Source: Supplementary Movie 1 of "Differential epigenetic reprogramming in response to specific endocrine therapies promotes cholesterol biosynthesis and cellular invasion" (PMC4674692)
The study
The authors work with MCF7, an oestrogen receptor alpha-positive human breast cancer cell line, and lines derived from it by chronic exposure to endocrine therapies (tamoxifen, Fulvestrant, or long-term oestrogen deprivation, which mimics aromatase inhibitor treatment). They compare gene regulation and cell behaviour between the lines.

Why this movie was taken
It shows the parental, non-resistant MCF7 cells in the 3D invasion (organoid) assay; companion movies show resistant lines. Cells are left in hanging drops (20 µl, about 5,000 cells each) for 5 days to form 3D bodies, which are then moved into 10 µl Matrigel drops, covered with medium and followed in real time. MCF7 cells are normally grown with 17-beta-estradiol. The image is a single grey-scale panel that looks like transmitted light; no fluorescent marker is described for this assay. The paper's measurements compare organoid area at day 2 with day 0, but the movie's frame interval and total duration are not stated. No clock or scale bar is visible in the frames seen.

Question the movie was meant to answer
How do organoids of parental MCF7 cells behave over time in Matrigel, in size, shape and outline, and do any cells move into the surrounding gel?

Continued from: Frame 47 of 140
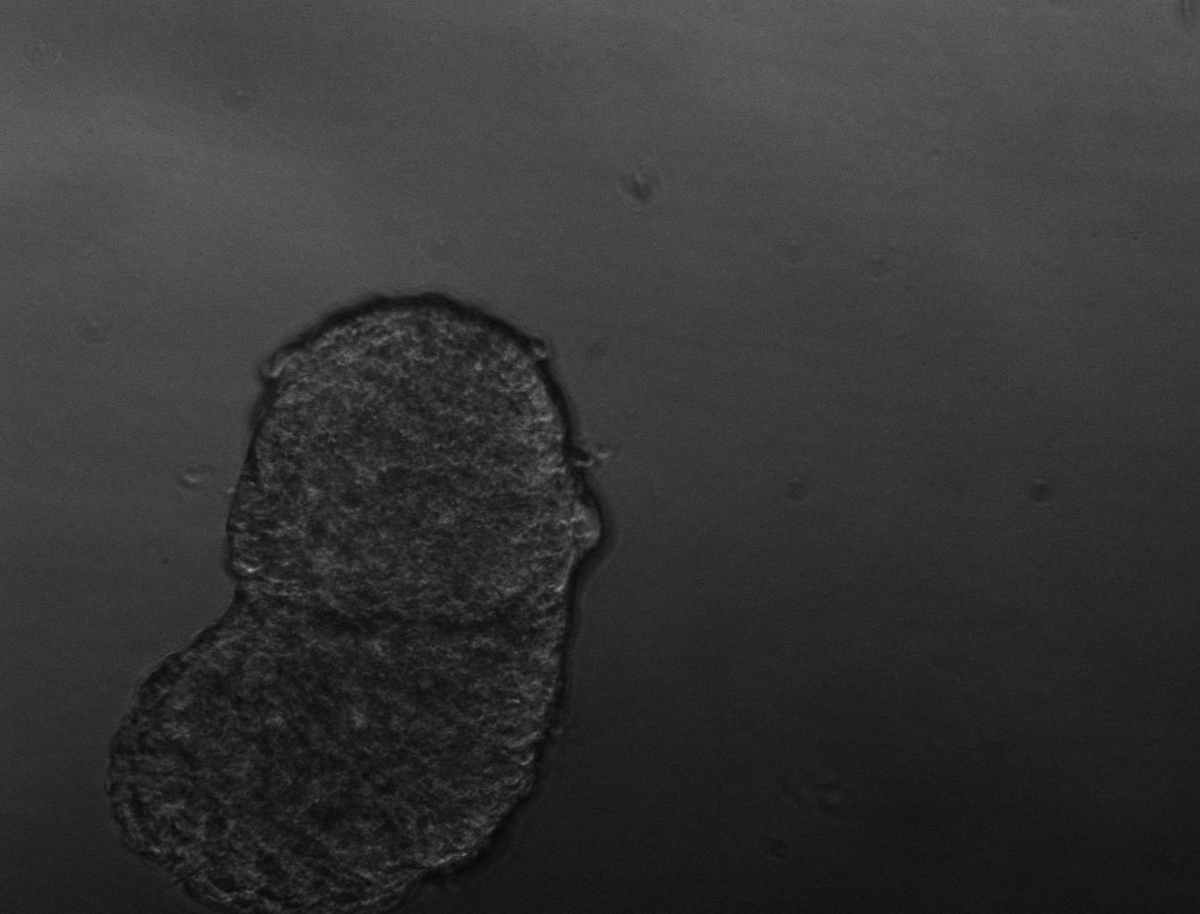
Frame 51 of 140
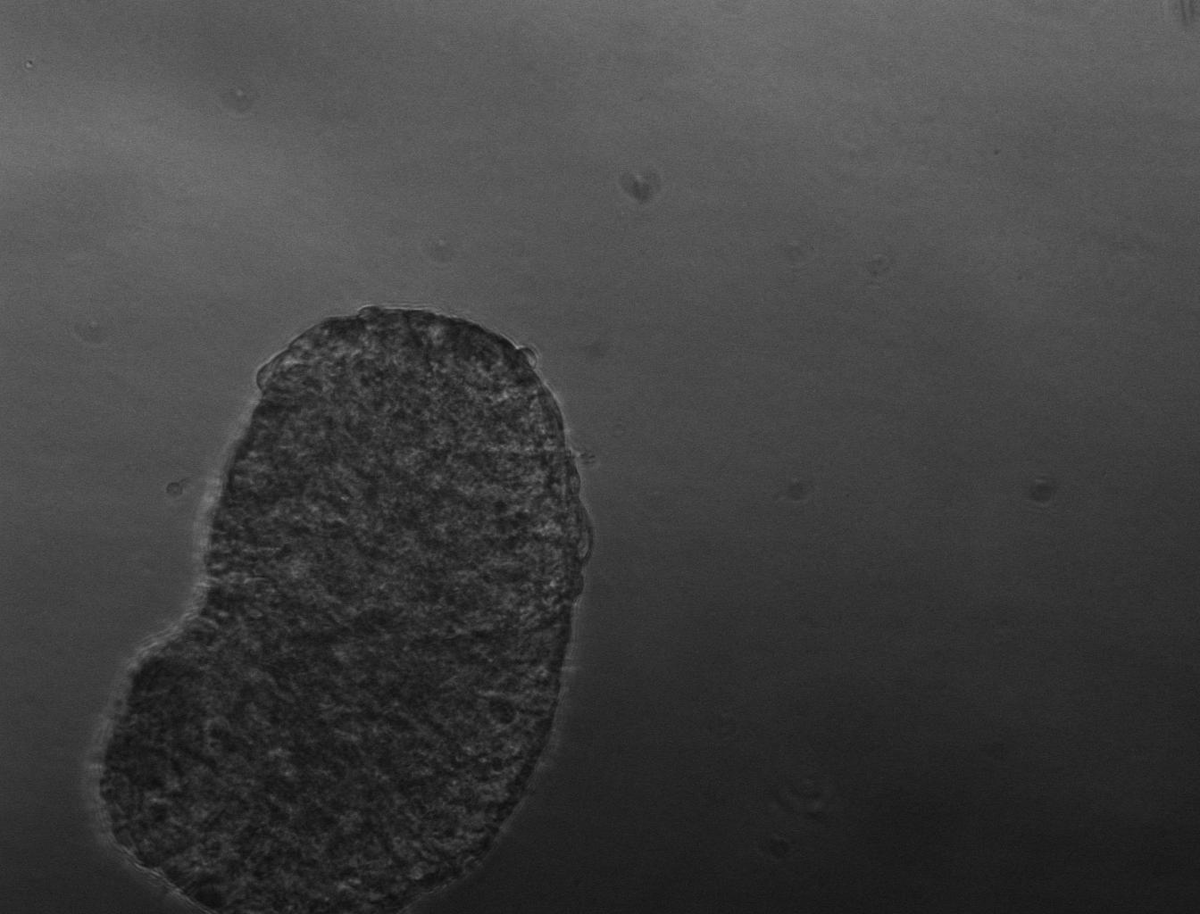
The two MCF7 bodies are now fusing more convincingly into one bean-shaped tissue. Their seam breaks into faint patches over several frames while the dark outer rim stays about equally thick, so focus is a weaker explanation for this fading than it was before. After the abrupt focal change in the last frame the seam is still not evident, whereas at frame 43 a thinner rim left it easy to see. Cells at the contact have probably tightened their adhesions and begun rearranging across it, although a seam at another depth could remain hidden.

The neck broadens as the notch keeps moving outward, and the crown settles slightly, consistent with tissue tension reducing exposed surface. The flank dome shrinks before the focal change and ends as a low, smooth cap, as expected for residual cells drawn back into the surface. Other small rounded caps remain on the shoulders. I see no strands or cells entering the gel. The lower end reaches the image edge, yet the visible tissue already covers about a tenth more area than the whole tissue did at frame 33, so it has probably grown or flattened as well as fused.

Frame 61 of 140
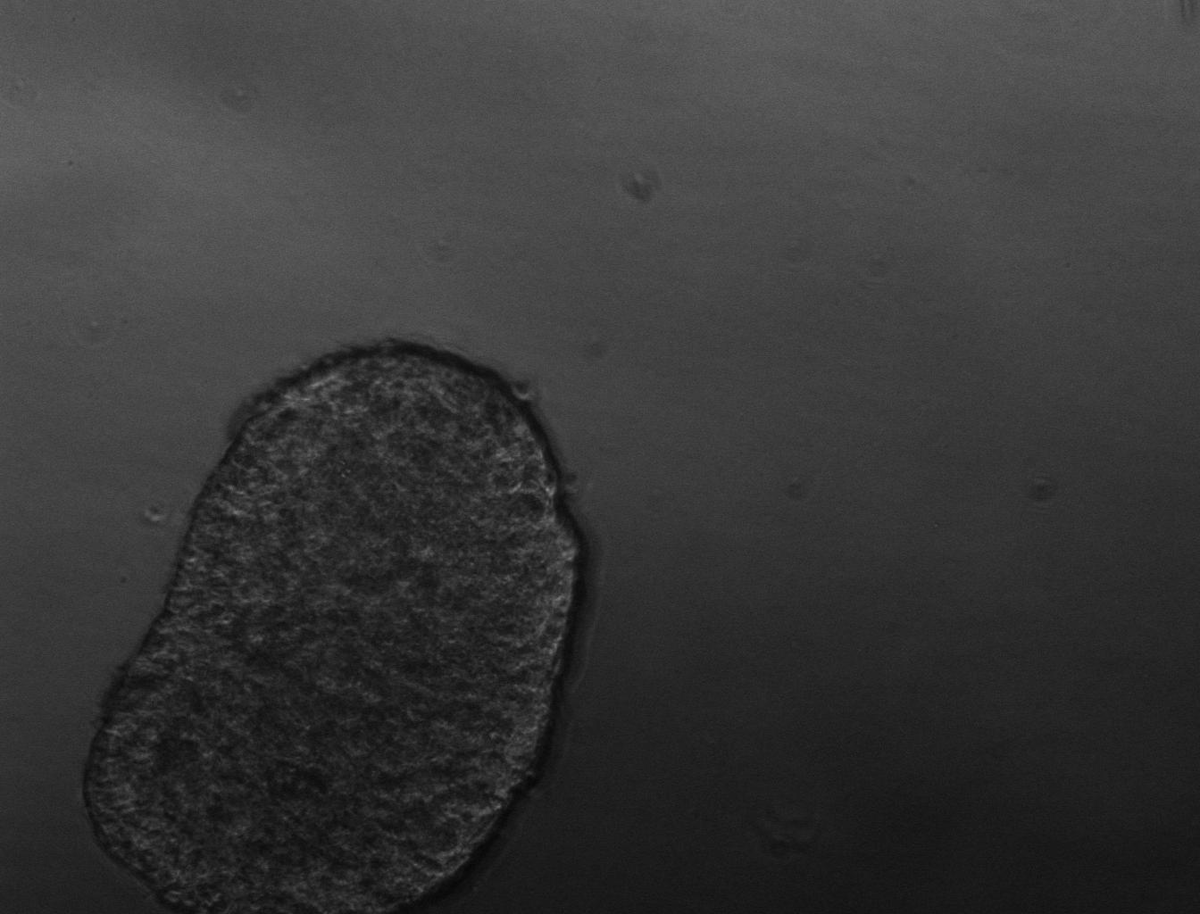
The two MCF7 bodies now behave as one tissue, rounding from a bean shape toward an oval. The concave flank fills in steadily until the sharp notch is only a shallow dip, and the neck thickens. The opposite flank seems almost still only because the whole sample drifts the other way; relative to the fine specks in the gel it also moves outward. Cells around the former junction have probably exchanged neighbours, letting cortical tension and adhesion flatten this inward curve, the last large excess of surface. The seam stays absent as the rim thickens, though thick tissue could still hide a boundary at another depth.

The crown sinks about as far as the specks in the gel do, so its descent is mostly sample drift and no longer shows the tissue shortening. Widening on both sides without shortening at the visible end is more than rounding alone would give, and proliferation or flattening probably contributes. The shoulder cap flattens into the outline, although the blurred rim may hide it. The opposite flank keeps a blunt step that does not extend. I see no strands or cells entering the gel, and the cropped lower end prevents a total size.

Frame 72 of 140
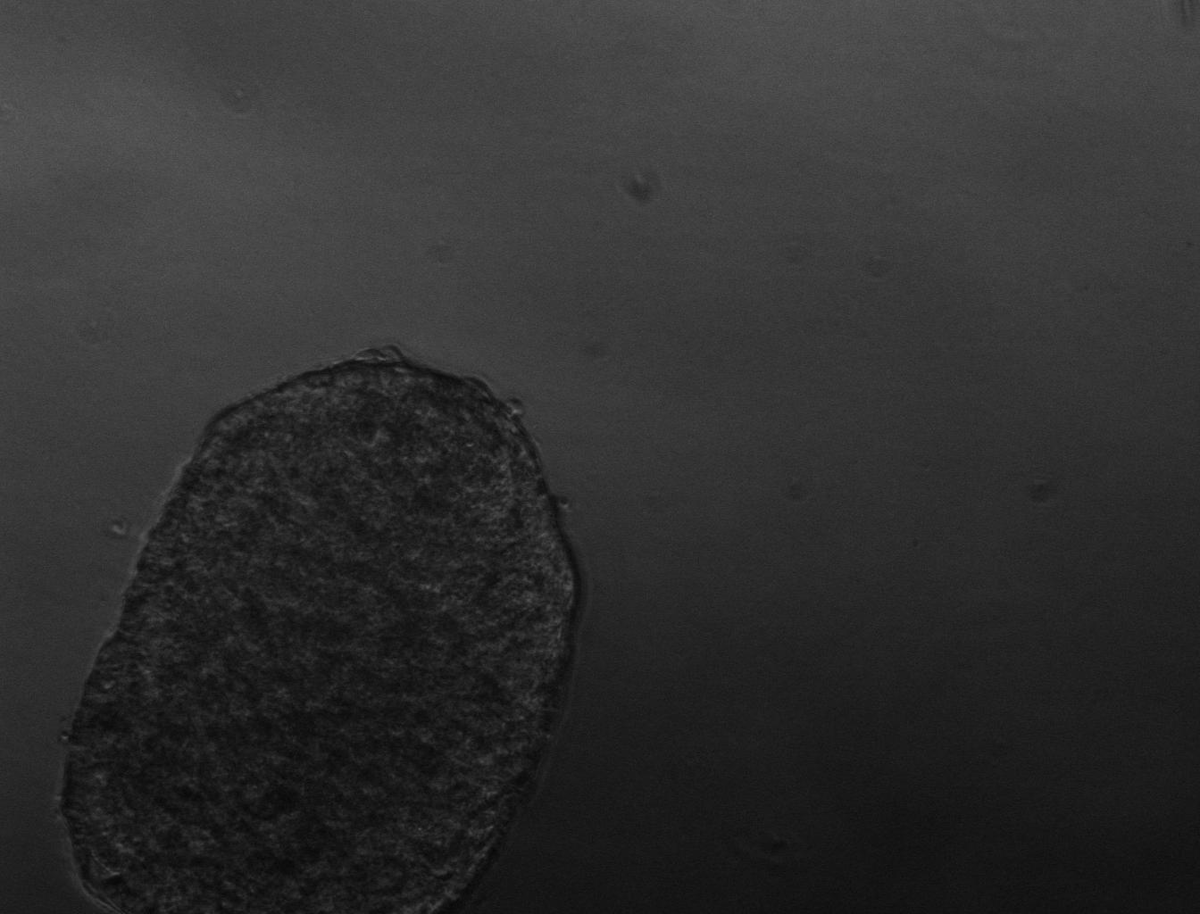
The MCF7 tissue completes its change from bean to oval, as the last inward curve on its flank fills in and becomes nearly straight. That flank and its shoulder advance steadily, while the opposite side moves outward only slightly once sample drift is allowed for, so the former neck widens mainly from one side. Cells are probably still exchanging neighbours under cortical tension and adhesion, with proliferation adding volume.

A speck beside the advancing flank moves outward far more than those on the other side, and the gap between them grows progressively. Drift alone cannot explain this, so it supports the idea that the tissue pushes nearby gel aside. The crown sinks a little less than the specks in the gel do, so its descent is drift and the tissue is not shortening there.

Small rounded bodies gather along the crown from about frame 65, before the final focal change sharpens them. They could be bulging, extruded or loosely attached cells; they stay at the surface, and I see no invasive strands. The lower end is cropped, but the visible tissue alone now exceeds the area of the whole tissue at the start by roughly a tenth, which favours growth or flattening over rounding alone.

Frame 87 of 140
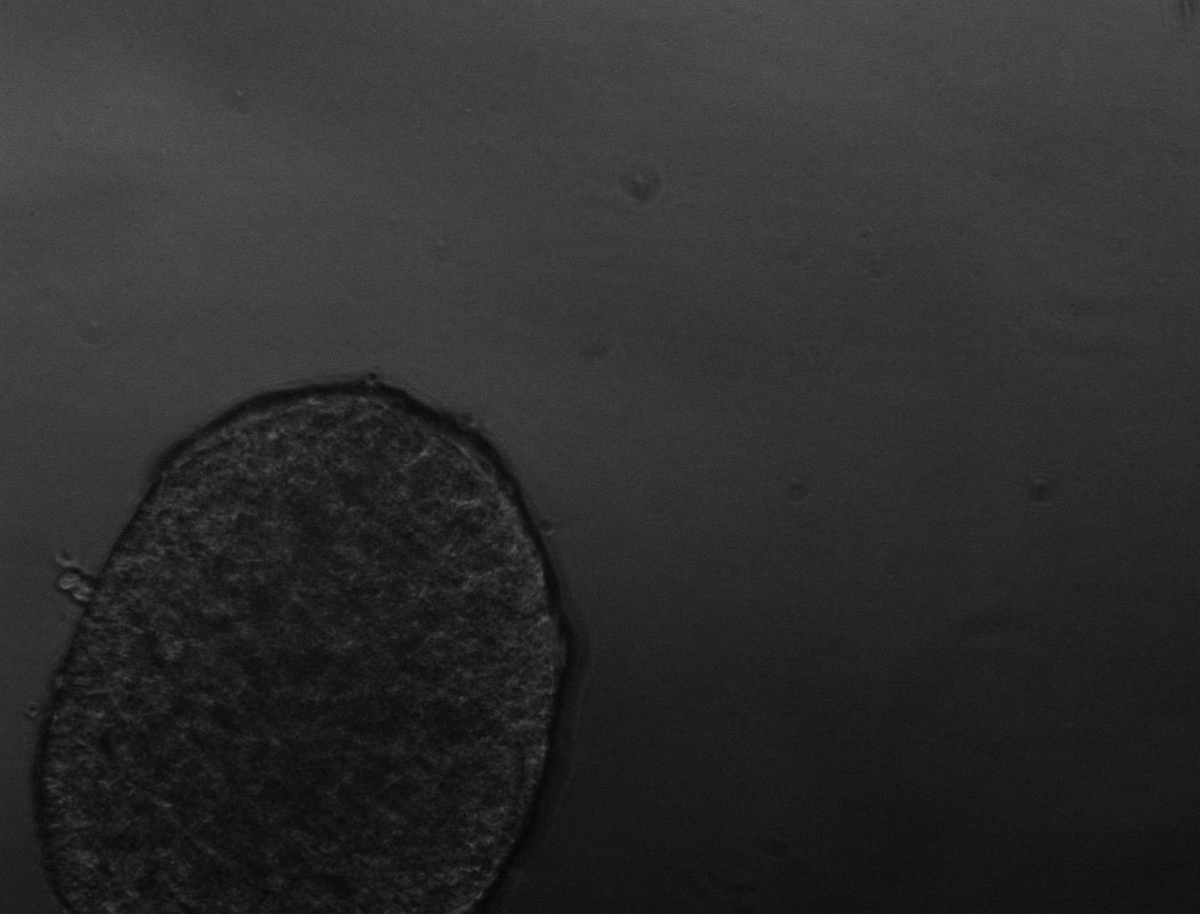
The MCF7 tissue keeps rounding into a blunter oval while it expands on both sides. The former concave flank changes from nearly straight to gently convex, and its step smooths out, widening the upper tissue. Relative to the drifting gel, the opposite flank moves outward at least as far, and the crown rises slightly. Rearrangement under tension would trade length for width, but expansion on every visible side points to growth or flattening as well. The thickening rim exaggerates it somewhat, and the cropped end prevents a total. The angular shoulder softens most abruptly between frames 77 and 79, so focus may exaggerate that change.

The speck beside the filling flank moves outward nearly twice as far as the sample drifts, while the one by the opposite flank lags behind the drift. Both are therefore displaced away from the tissue, as expected if it pushes the nearby gel aside.

By frame 85, rounded, refractile bodies appear between that speck and the flank, and by 87 they form a small cluster touching the surface. They may be extruded or dying cells, or shed debris, possibly revealed by focus. This is the first candidate for outward cell movement, but their round shape and lack of elongated protrusions do not establish invasion.

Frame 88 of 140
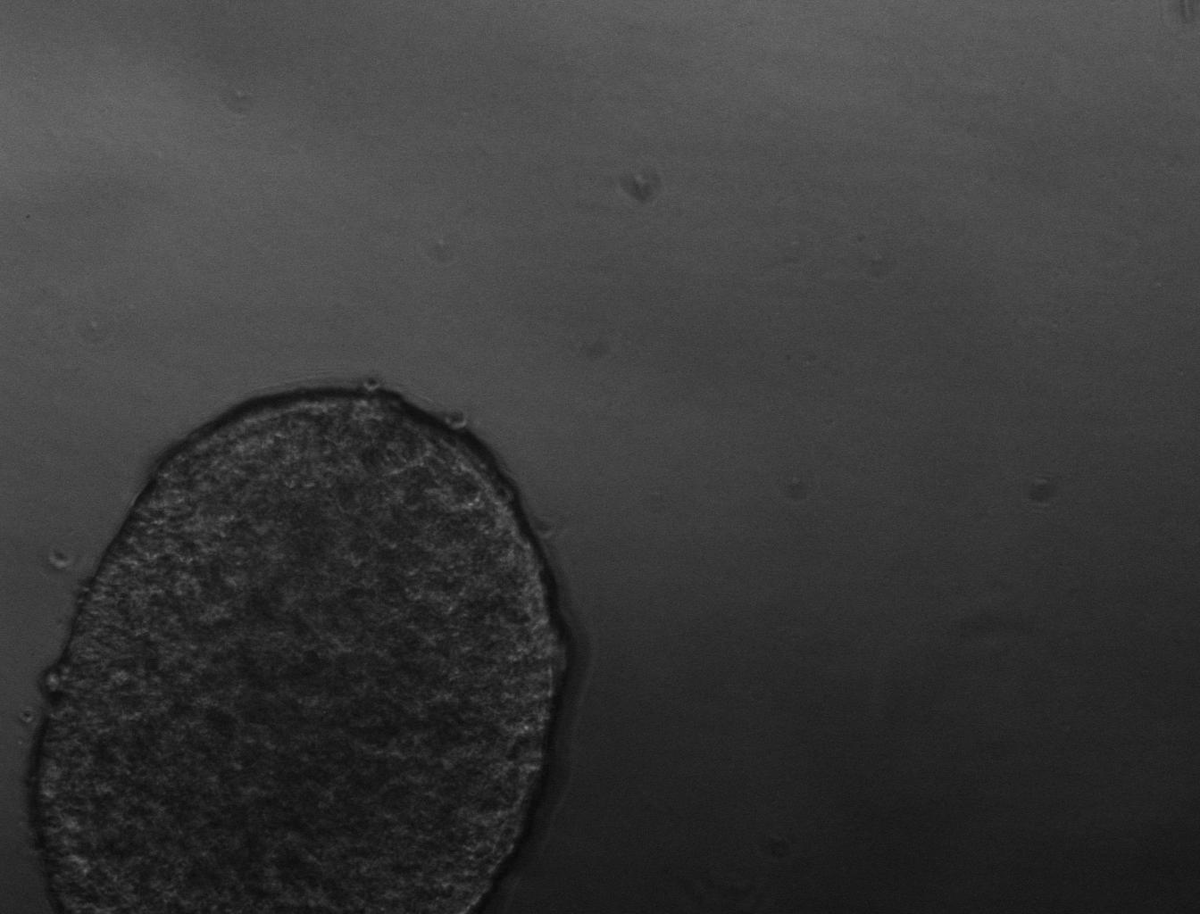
The MCF7 tissue stays one cohesive oval, and the small cluster that touched its flank at frame 87 drops out of view within a single frame. One round body remains off the surface there. Another, further down the flank, is now sharp where only a faint bump lay at frame 87, so a change of focal level probably explains both the loss and the gain. The cluster's disappearance therefore tells us little about whether its members are shed, dying or migrating cells, or debris.

Both flanks, the crown and the nearby bodies all shift by a similar small amount in the direction in which the whole sample drifts. Once that is allowed for, the outline changes too little to show reshaping, gel displacement or growth in this step. The border remains smooth, with no strands entering the gel.

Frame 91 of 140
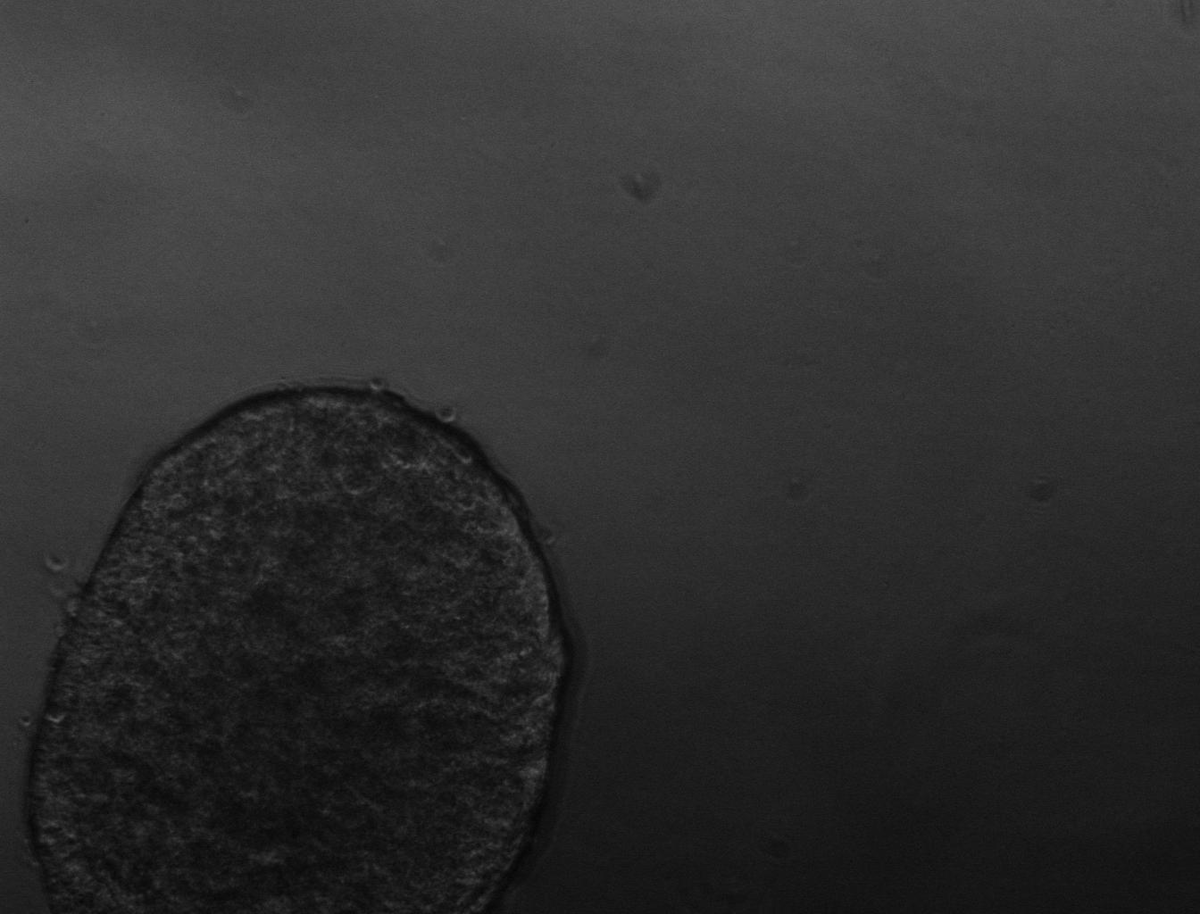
The MCF7 tissue holds its oval shape, with no measurable growth over these few frames and the lower end still cropped. Activity is confined to its surface. On the crown, two rounded bodies steadily draw closer together, mostly because the one toward the opposite flank moves in. Uniform drift of the sample cannot bring them together. They may be carried by rearranging surface cells, or be loosely attached cells rolling or crawling along the tissue; a local change this small cannot separate these.

On the flank, rounded bodies come back into view by frame 90 and form a short group from the surface to the outer body by frame 91, which confirms that they come and go partly with focus. Lower down, one attached body fades as another becomes visible, which also suggests focus. Their round form still fits extruded, dying or shed cells, and no elongated strand links them to the tissue, so invasion remains unproven.

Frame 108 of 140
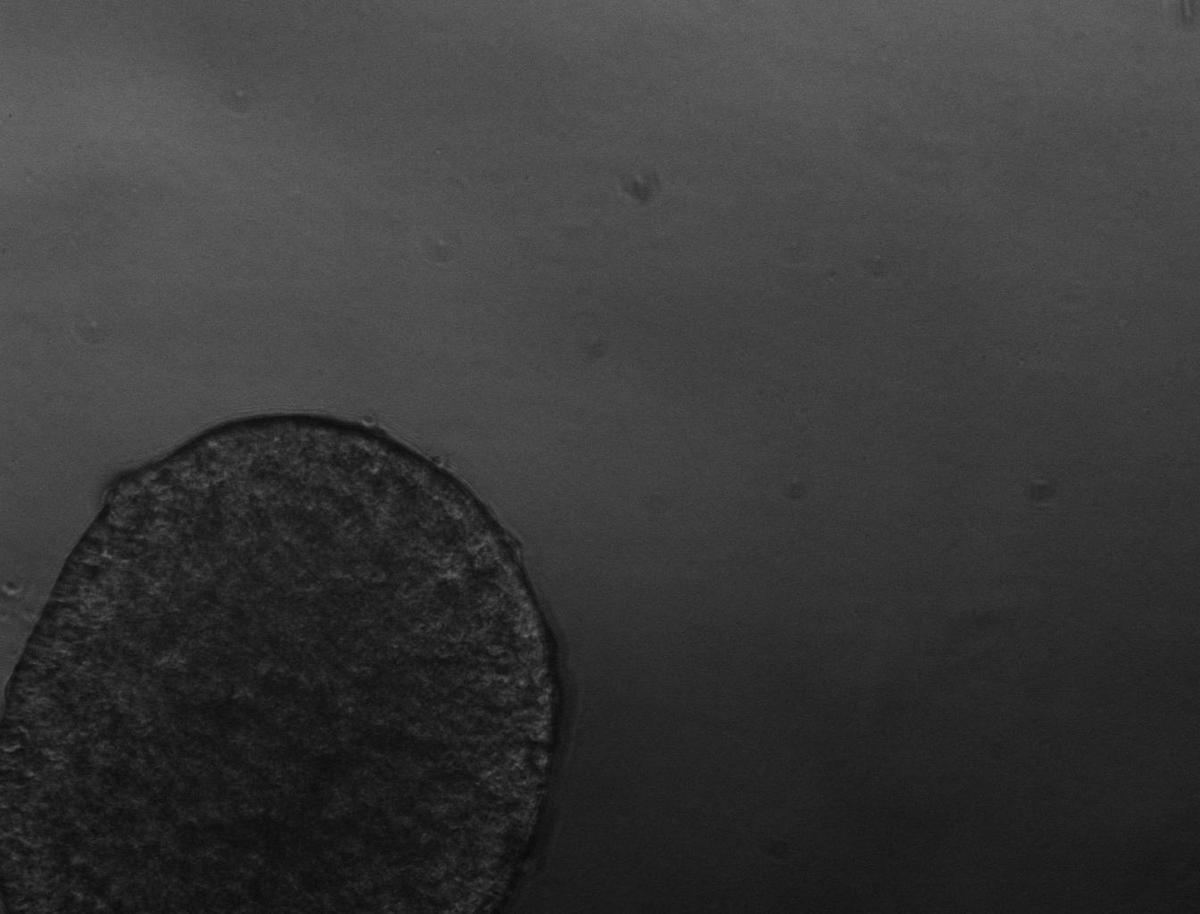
The MCF7 tissue stays cohesive and keeps rounding, but rounded cells or bodies repeatedly come and go at the shoulder above the filling flank. A refractile body sits on the corner there at frame 93 and is gone at 94 as the focus changes. The corner becomes a blunt knob by 97. Another round, refractile body appears beside it at 99, is large and bright by 102 and gone by 104, and the remaining peg and notch relax into a low swelling by 108. This looks most like a rounded, probably extruded or dying cell, or a large bleb, that detached or left focus, after which tension smoothed the gap; a cell rounding for mitosis is less likely. The bulge sends no strand into the gel.

Relative to the drifting sample, both flanks move outward, and the outer body beside the filling flank moves outward too, so broadening and gel displacement continue. The crown and the bodies on it sink about as far as the sample drifts. Those two bodies keep drawing closer, more slowly, until about frame 104, then move apart slightly. The filling flank now reaches the image edge, yet the visible tissue still covers nearly a fifth more area than the whole tissue at frame 1, so growth or flattening is likely although its final extent is hidden.

